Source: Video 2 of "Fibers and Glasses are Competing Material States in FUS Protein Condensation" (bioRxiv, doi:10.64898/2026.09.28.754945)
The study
The authors work in vitro, without cells. They form condensates from purified wild-type FUS tagged with mGFP, add fragmented preformed FUS fibres ("seeds") to start fibre growth, and use confocal fluorescence microscopy to study how fibres and condensates relate to each other.

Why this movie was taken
It belongs to the first experiments, in which seeds are added to liquid-like condensates, and it is cited for condensates near a seeded region. Three panels show the same field: left, FUS-mGFP (green, the FUS protein); middle, proteostat (white, a dye that fluoresces when bound in the cross-beta sheets of amyloid fibres); right, the two merged. Volumes were taken every 20 min; the related figure shows maximum intensity projections, and the movie is probably displayed the same way, but this is not stated. The printed clock runs from 160 to 740 min, probably counted from seed addition. Scale bar 10 µm.

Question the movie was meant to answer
What happens over time to the FUS-mGFP and proteostat signals, in condensates with proteostat signal and in neighbouring ones without it?

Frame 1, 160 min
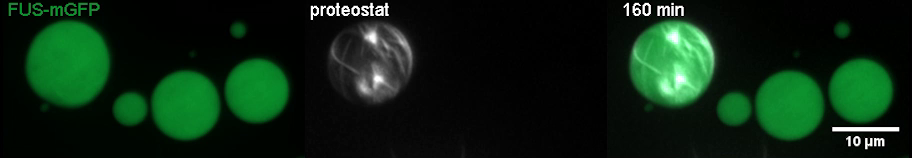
FUS is an RNA-binding protein whose disordered, multivalent chains attract one another weakly, so the purified protein separates into dense droplets that exchange molecules with a dilute surrounding solution. FUS can also stack into cross-beta fibres, a more ordered and probably more stable state that is slow to nucleate. Seeds bypass that barrier by offering ready-made ends, onto which FUS molecules can add and convert. The experiment asks where growing fibres get their protein, and whether nearby liquid droplets convert too, lose material through the shared dilute phase, or stay unaffected.

At 160 min, fibre formation is well under way in one of the condensates. The largest, about 13 µm across, contains proteostat-positive strands and a few intense foci, probably seed clusters or fibre bundles. Several strands curve along its edge, suggesting that fibres lie at the interface or bend against it, although a projection would overlay surface and interior. This condensate is still round and its FUS-mGFP nearly even, so the fibres coexist with abundant FUS that has probably not converted. Its neighbours are round, uniformly filled with FUS-mGFP and without detectable proteostat signal, as expected for droplets that received no effective seed. Faint proteostat-positive traces at the margin of the field, outside any droplet, suggest that a few fibres also lie in the dilute phase, but none has visibly converted a neighbouring droplet.

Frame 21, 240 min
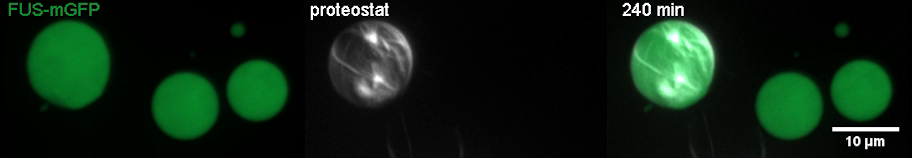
The fibre-containing condensate has fused with its smallest close neighbour, which disappears between 160 and 180 min as a proteostat-negative cap appears on the facing side. The cap flattens only gradually, leaving a slight bulge at 240 min. Ordinary liquid droplets of this size usually round up far faster, so the fibre network, whose strands barely move, probably acts as an elastic scaffold that resists flow. The cap's FUS may be seeping into the network, feeding fibre growth or escaping through the dilute phase; these frames cannot separate these routes. Meanwhile the faint proteostat signal in the condensate's dimmest part rises by about half, so amyloid is probably still forming or spreading within it.

Faint proteostat-positive filaments also lengthen from the margin of the field into the space between condensates, so fibres probably grow from FUS in the dilute phase too. The two large neighbours remain round, stationary and proteostat-negative, but each becomes about 4-5% narrower: a first hint that they are supplying FUS to the dilute phase.

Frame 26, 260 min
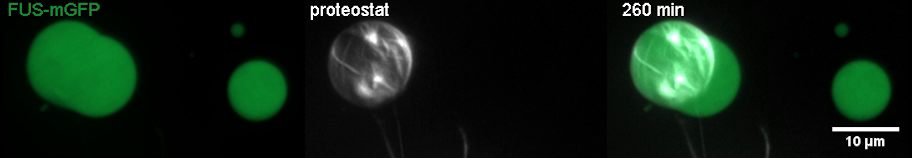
The fibre-containing condensate has now captured the nearer large neighbour: that droplet is gone from its place, and a proteostat-negative lobe covers the facing side. The droplet had held its place to within about 0.1 µm since 160 min, then crossed about 7 µm within one interval, so free Brownian motion or steady drift explains this poorly. It was probably stuck to the glass and then released. What moved it is not shown. A filament whose tip overlapped its edge at 240 min could have pulled it, or a FUS gradient around the growing fibres could have driven it; in simulations, concentration gradients move condensates in a direction set by their interactions (PMC11223496).

FUS-mGFP looks continuous across the contact, yet a shallow neck persists and the proteostat-positive region keeps its round outline and strand pattern. The simplest reading is that liquid FUS has joined and wetted the condensate while the fibre network stays confined behind its old boundary, supporting the scaffold idea. In a projection, a droplet lying partly above or below could look similar, so complete fusion is not proven.

The outside filaments look brighter and longer at once, and some now reach the condensate's edge. They also shift sideways as the droplet leaves, so part of this apparent growth may be displacement into the imaged volume. The remaining large neighbour stays round, still and proteostat-negative, but narrows by about 3% in this interval.

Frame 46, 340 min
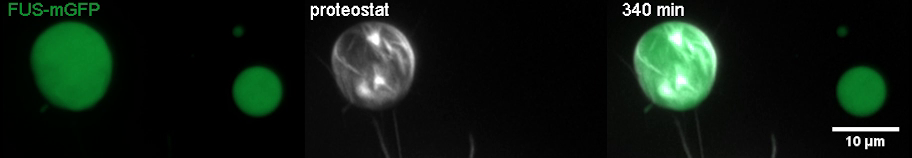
The fibre-containing condensate is taking up the captured droplet, while the last large neighbour shrinks without touching it. The proteostat-negative lobe recedes by roughly 1.2 µm every 20 min and is gone by about 320 min, yet the host's proteostat-positive outline hardly widens. Simple liquid mixing should have enlarged the host, so the lobe's FUS probably packs into the network, converts to fibre or leaves through the dilute phase. Proteostat signal does rise inside the host, most clearly in its formerly dim side, which supports some conversion. Liquid hidden above or below in the projection remains another possibility.

The separate neighbour goes from about 8.8 to 7.3 µm across, roughly 40% of its volume if spherical, while staying round, stationary and proteostat-negative. The tiny droplet shrinks too, and a still smaller one disappears. This strengthens the idea that growing fibres lower the dilute FUS concentration and make droplets dissolve at a distance without converting.

Faint new filaments project from the host's far side, and its outline becomes slightly angular, as expected if fibres increasingly set its shape. The curved filament in the gap does not grow visibly: it swings about 1 µm away from the host and its visible part shortens by nearly 1 µm, perhaps by moving partly out of the imaged volume.

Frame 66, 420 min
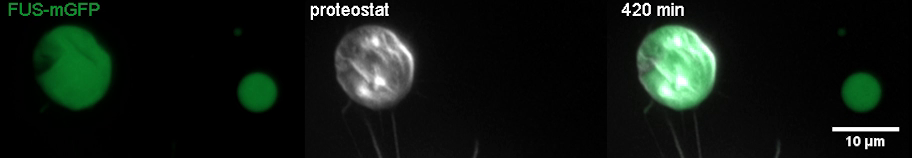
The fibre-containing condensate is now losing its liquid FUS and leaving fibre scaffold behind. A FUS-mGFP-poor pocket opens at one edge by about 380 min and deepens inward, and by 420 min a narrow cleft parallels the strands on the opposite side. Proteostat-positive strands and rim still cross the pocket, so fibres persist where dense liquid has gone. In a maximum projection, a dark pocket means depletion through most of the depth there. Its fairly sharp border suggests a liquid front receding through a porous network, perhaps pinned by fibres, while growing fibres probably consume the FUS. Local conversion to less dense fibre and liquid flow elsewhere within the network could both contribute. The network itself starts to give way: the body narrows by about 7% across the strands, and the strands begin to shift.

The separate neighbour shrinks steadily from 7.3 to about 5.8 µm, losing roughly half its volume, yet stays round, evenly filled and proteostat-negative; the tiny droplet fades too. Both changes fit fibre growth draining the liquid phase, inside the host and at a distance. Additional thin filaments appear below the host, so outward growth continues there, whereas the visible part of the curved filament in the gap shortens by more than 1 µm.

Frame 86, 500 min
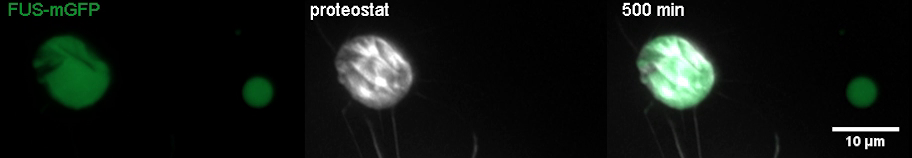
The fibre-containing condensate keeps contracting as it loses liquid FUS, and its network compacts rather than staying a rigid shell. Across the main strand direction the body narrows by about 13% and its strands and foci draw closer together, while its length along the strands falls only about 5%. One flank flattens, so the aligned fibres increasingly set the shape. Surface tension of the receding liquid probably squeezes the bundles together, since they yield sideways more easily than lengthwise. The FUS-mGFP-poor cleft sharpens and lengthens parallel to the strands, as if liquid drains between bundles. Proteostat signal intensifies inside, but summed over the shrinking body it rises only about 2%, so packing probably explains more of this than new amyloid; a projection cannot settle it.

The separate neighbour shrinks from about 5.8 to 4.4 µm, losing over half its volume, yet stays round and proteostat-negative. Its diameter falls at a nearly constant rate, so the fibres' drain on the dilute phase persists. The tiny droplet almost vanishes. Thin filaments become clearer on the host's far side and toward the neighbour, so outward growth probably continues.

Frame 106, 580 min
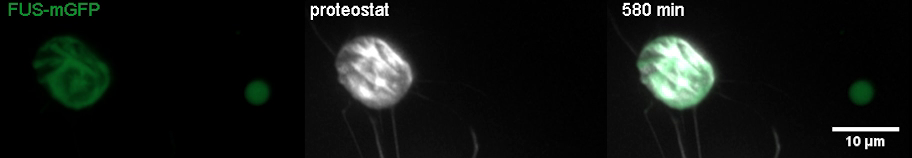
The fibre-containing condensate now loses most of its remaining liquid FUS from within, leaving a mostly fibrous body. The change is abrupt: by 540 min the flank beyond the cleft turns patchy and a FUS-mGFP-poor pocket opens at the end facing the separate neighbour, and by 560 min such pockets nearly encircle a brighter core. The remaining FUS-mGFP increasingly follows strands. Maximum projection probably makes this look more sudden, since a pocket darkens only when dense FUS is gone at nearly every depth. Some bleaching is possible, because the neighbour's brightest part dims by about 15%, but it cannot explain pockets that lose about half their signal in places.

Contraction ends between 520 and 540 min, just as the pockets open, and the body widens very slightly, by about 2%; after that its proteostat pattern hardly changes. The compacted fibres have probably jammed and bear the load, so further loss opens cavities instead of shrinking the body, and the broken liquid may release some of its squeeze. The missing FUS may have added to existing fibres or left through the dilute phase.

The neighbour shrinks from about 4.4 to 3.4 µm, losing roughly half its volume, still round and proteostat-negative. Its diameter falls more slowly than before, perhaps because fibre growth is weakening. The tiny droplet is barely detectable.

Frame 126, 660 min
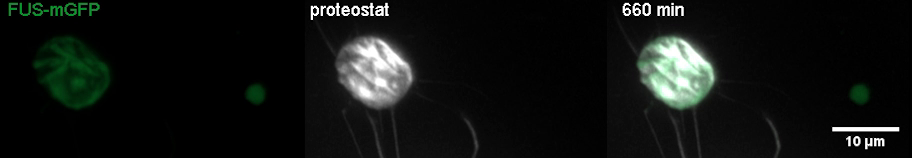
The fibre-containing condensate continues to lose FUS from between its fibres, while its outer shape and proteostat pattern barely change, as expected of a jammed scaffold. The FUS-mGFP link between its bright core and the neighbouring strand breaks by about 600-620 min, leaving a FUS-poor ring around the core. The ring loses nearly 30% of its signal but the core less than 10%, so this is local loss and not only general fading. That core coincides with an intense proteostat focus, so it is probably a dense fibre cluster, perhaps with adhering liquid, rather than a leftover droplet.

The separate neighbour shrinks from about 3.4 to 2.8 µm, losing nearly half its volume, still proteostat-negative. It stays round until 640 min, but at 660 min one side is flattened and its centre has shifted by about 0.3 µm, so it may be starting to stiffen or stick to the glass. If diffusion limited its dissolution under constant drain, its diameter should fall faster as it gets smaller. It falls more slowly instead, so the drain has probably weakened or release from the droplet has slowed. The earlier constant rate does not by itself show weakening, because exchange limited by the droplet's interface, proposed for other condensates (PMC11424094), would also give it.

The curved filament in the gap nevertheless gains roughly 2 µm of clearly visible length toward the host, along a fainter arc, so outside fibres are probably still elongating or thickening.

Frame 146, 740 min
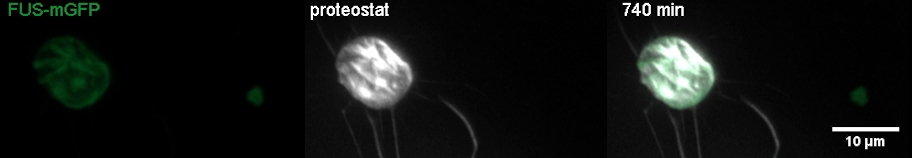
The last neighbour is ceasing to behave like a simple liquid as it dissolves. It becomes distinctly angular by 680 min and roughly triangular by 740 min, while narrowing from about 2.8 to 2.4 µm, and its centre keeps shifting by a few tenths of a micrometre although it had stayed in place for hours. Surface tension should quickly round so small a liquid droplet, so its remaining FUS has probably gelled or become pinned to the glass, dissolving unevenly. Absence of proteostat signal gives no sign of amyloid conversion, although a little could go undetected. A weaker drain or slower release from a hardening droplet could each explain its slowing shrinkage.

The curved outside filament supports continued consumption: its bright part advances about 4 µm toward the host along the fainter arc, unevenly, with the largest step after 720 min. FUS is probably adding there, perhaps as a second fibre tracking the first.

The host's fibre framework holds still while FUS-mGFP fades by a similar 12-13% on its core, its strands and the gaps between them. Such even fading fits bleaching better than further drainage, and the neighbour dims too.

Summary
FUS can exist as liquid droplets, dilute molecules or cross-beta fibres, and seeds bypass slow fibre nucleation. At 160 min one condensate held proteostat-positive strands within abundant, even FUS-mGFP; its neighbours had no detectable proteostat signal. The host took in its smallest close neighbour by 180 min. A large one, stationary until 240 min, joined it, at least in projection, at 260 min, and its proteostat-negative lobe was gone by about 320 min without matching enlargement of the fibre region. FUS-poor pockets opened in the host from about 380 min. The network compacted, mainly sideways, until about 520 min, then probably jammed as pockets opened abruptly inside (540-560 min), and by 580 min FUS-mGFP mostly followed the fibres. Thin fibres meanwhile grew outside condensates. The last large neighbour shrank without visible contact from about 8.8 µm (260 min) to 2.4 µm (740 min), becoming angular only near the end. Fibre growth probably lowers dilute FUS, so droplets dissolve to replenish it: the fibres act as a sink.

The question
In the proteostat-positive condensate, the dye signal rises and spreads into dim regions until about 340 min, then brightens mostly as the body compacts, while FUS-mGFP is lost between strands, leaving a fibrous body (160, 420, 580, 740 min). Proteostat-negative neighbours either merge with it (180, 260 min) or shrink at a distance, losing over 95% of their volume if spherical, without detectable proteostat signal (260–740 min). The movie answers clearly what happens to the signals in this field. It answers the mechanism only partly: transfer of FUS from droplets to fibres is inferred, since no molecules are tracked. There is one host and no unseeded control, and loss to surfaces is not excluded. FUS-mGFP also dims in the separate neighbour throughout, more than its smaller size explains, so some bleaching is likely; size and local pockets are safer evidence than brightness.

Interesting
1. The last droplet loses its roundness from 660-680 min. It may have hardened, or become pinned to the glass, without detectable amyloid. In another movie of the study, droplets around a fibre mass also turn irregular as they shrink. Confidence is moderate for the shape and low for the cause. Photobleaching recovery during shrinkage, and differently coated glass, would separate these.

2. From 340 to 520 min the host narrows by about 21% across its strands but 9% along them, then stops contracting, widens by about 2% and hollows. Receding liquid may squeeze aligned bundles by capillary force until they jam and the liquid breaks up. Confidence is moderate. Three-dimensional segmentation with strand tracking, and optical-tweezer or micropipette tests of stiffness along and across strands, could check this.

3. A bright filament segment shortens and swings away from the host until about 420 min, then advances along a fainter arc, by about 4 µm in the last 80 min and unevenly. A second fibre may be tracking the first, or the fibre may be thickening; movement into the focal volume is less likely for the late advance. Confidence is low. Faster super-resolution imaging with FUS added in a second colour would show where molecules join, and electron microscopy would count filaments.

